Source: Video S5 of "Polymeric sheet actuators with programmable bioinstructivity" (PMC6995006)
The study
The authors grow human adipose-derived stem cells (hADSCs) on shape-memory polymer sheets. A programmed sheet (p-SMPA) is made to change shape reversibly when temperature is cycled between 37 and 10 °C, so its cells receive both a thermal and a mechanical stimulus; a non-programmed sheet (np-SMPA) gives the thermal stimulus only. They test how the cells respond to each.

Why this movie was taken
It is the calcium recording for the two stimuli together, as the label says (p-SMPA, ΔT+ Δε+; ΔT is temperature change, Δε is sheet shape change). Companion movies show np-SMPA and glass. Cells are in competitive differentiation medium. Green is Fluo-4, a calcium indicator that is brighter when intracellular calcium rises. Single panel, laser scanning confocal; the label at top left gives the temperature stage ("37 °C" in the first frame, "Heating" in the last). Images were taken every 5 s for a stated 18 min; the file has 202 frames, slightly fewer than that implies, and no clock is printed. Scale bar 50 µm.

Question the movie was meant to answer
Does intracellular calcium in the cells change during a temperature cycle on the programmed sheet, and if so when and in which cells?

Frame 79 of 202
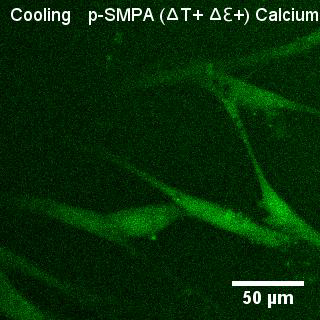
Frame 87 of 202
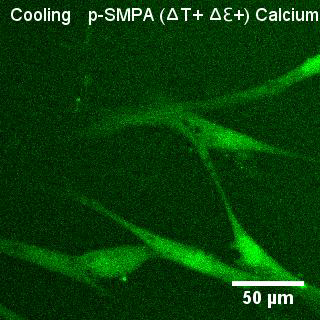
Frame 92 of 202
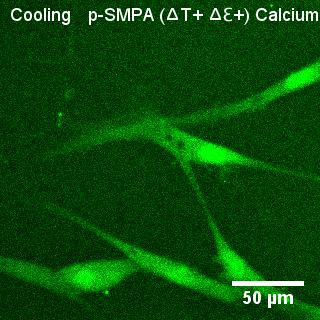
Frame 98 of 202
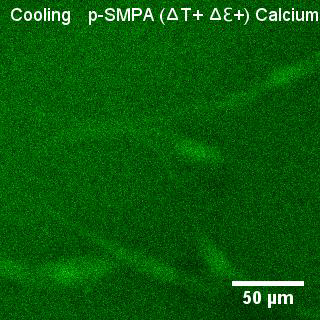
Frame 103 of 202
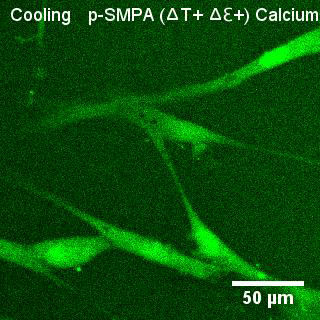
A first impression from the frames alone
Touching cells start their cooling rise one by one, without a wave. The frames show the right-hand and spindle cells gaining Fluo-4 signal by about 6.5-6.7 min, while the branched cell and the cell-free sheet dim. The branched and left-hand cells climb steeply only by about 7.2-7.6 min, and the thin bridge carries no bright front. A cold effect on the dye, or a shared focus change, should act on all cells nearly together. Inference: each cell has its own threshold, set by channel complement, pump capacity or local membrane tension, and gap-junction coupling is too weak to synchronise them. The order runs roughly from the right-hand cell toward the left and upper cells, so a front of tilt, temperature or curvature crossing the sheet is a serious alternative.

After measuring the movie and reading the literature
Neighbouring stem cells respond to cooling at different times
In one recording of stem cells being cooled, one cell raised its calcium signal about 40 seconds before two of its neighbours, with no strong wave seen along a thin bridge; smaller or less certain time differences appear in the two control recordings, and the cause is untested.

The claim rests on few cells. In this recording three of five cells can be timed cleanly: one rises early and two rise late. There is no repeat cycle, local temperature, height or coupling measurement, so the cause is untested.

The right-hand cell reached half its rise at frame 79.4, the branched cell at 87.0 and the left cell at 88.3 (tracking; timing), a gap of 38-45 s. Changing region size or baseline moves these by at most 0.6 frame. The two late cells are about one frame apart, so "one by one" is too strong. The spindle cell's gain is mixed with a refocus, and a fifth cell was already bright when it entered the field.

Focus was the main worry. Haze from the cell-free sheet fell until frame 81, then jumped at 82. This explains the reported dimming of the branched cell and sheet. It does not explain the gap: the late cells climb in steady haze, the right cell is twice as bright at matched haze, and a later focus loss hit all six followed regions within a frame.

The bridge shows no moving front. Artificial fronts of 20 grey levels are found and 10 are missed, so only a strong wave is excluded. That does not show weak gap-junction coupling.

Controls are mixed. On glass, all six timed cells differ, but within about three frames. On the non-programmed sheet, three of three bright cells rise together, against the claim; two dim cells are later, one of them unsafe at the frame edge. Some stagger therefore needs no sheet strain, but whether strain widens it cannot be judged from one movie per condition. A front in position also remains possible: the main-movie order fits a plane, with too few cells to test it.

The most likely account is that cells have their own cold timing (about 60%). Thresholds, channels, pumps and tension are inference.

The paper plots averaged or bulk calcium, responder percentages and two single-cell traces (Figs 1, 2, S5, S6) and does not discuss onset order, though fewer cells responding at 30 °C than at 10 °C implies different thresholds. Cooling responses in MSCs are known as field averages, individual cold thresholds are known in neurons, and cell-intrinsic calcium variation is known for ATP. What is left as new is a small measured onset gap: a modest new case of a known kind.

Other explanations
(1) Front in position (strain, curvature, temperature), about 15%. For: S5 onsets fit a plane (R2 1.00; only 4 points for 3 parameters, permutation p = 0.083), 11.6 px per frame, about 1.6 µm/s. That plane predicts about frame 86 for the upper-right cell, which was already bright at 85: roughly compatible. Against: poor planes in S7 (R2 0.40, p = 0.47) and S6 (R2 0.45, p = 0.53), both low power. A thermal front this slow is implausible, as heat crosses 100 µm of water in under a second (established physics; inference). A strain front is not excluded.
(2) Focus or tilt, about 10% for the right-versus-late gap. For: haze swings and the frame-82 refocus; the right cell's rise falls inside that drift. Against: doubled brightness at matched haze, steady haze for the late cells, near-synchronous real focus loss. It does account for the sheet and branched-cell dimming and much of the spindle's gain.
(3) Chemical or subthreshold cell-to-cell signal (ATP, IP3), about 8%. For: neighbours follow in about 40 s. Against: no front of 20 grey levels or more in the bridge; weaker or extracellular signals are not excluded.
(4) Spontaneous transient in the early cell, about 5%. The paper shows such events (Fig. S5G), and one glass cell rises before or at cooling. Against: the right cell's signal stays high for minutes.
(5) Cold effect on the dye, about 2%: should act nearly together; may add to amplitude.

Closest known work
Nearest: PMC10716030 (passages opened): murine MSCs raise Ca2+ on cooling below about 23 °C, partly through TRPM8. Same stimulus and cell class; differs by averaging the whole field.
PMC11655194 (passages opened): individual trigeminal neurons have cold thresholds from 19.8 to 33.4 °C, tuned by TRPM8 and Kv1. Same idea of per-cell cold onset; neurons, known temperature.
PMC9890232 (passages opened): cold-threshold histograms in DRG and sympathetic neurons; STIM1/ORAI1 route.
PMC5199124 (passages opened): Ca2+ response to ATP varies between cells, is not spatially correlated, mostly pre-existing cell state. Different stimulus.
PMC6995006 (source, opened): population data, two single-cell traces.
Left as new: only the measured onset gap between nearby human adipose stem cells during cooling (3 clean cells on the programmed sheet, 6 on glass).

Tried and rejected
Focus artefact: rejected for the right, branched and left cells; accepted for the sheet and branched-cell dimming and much of the spindle's gain. Planar front: fits S5 with one degree of freedom; not seen in S6 or S7, low power. Bridge front: none; sensitivity measured by injection, misses 10 grey levels, finds 20. ROI and baseline choice: moves S5 onsets by at most 0.6 frame. S6 as a clean repeat: withdrawn, because 3 of 3 bright cells are synchronous and one dim late cell is at the frame edge. Automatic label-change detection failed in two movies, so no onset temperature is claimed. S7 has field-wide brightness jumps at frames 63-64 and 87; timing there used only frames 66-78, when haze went 74 to 78 (a check gives 72-80 for frames 66-79).

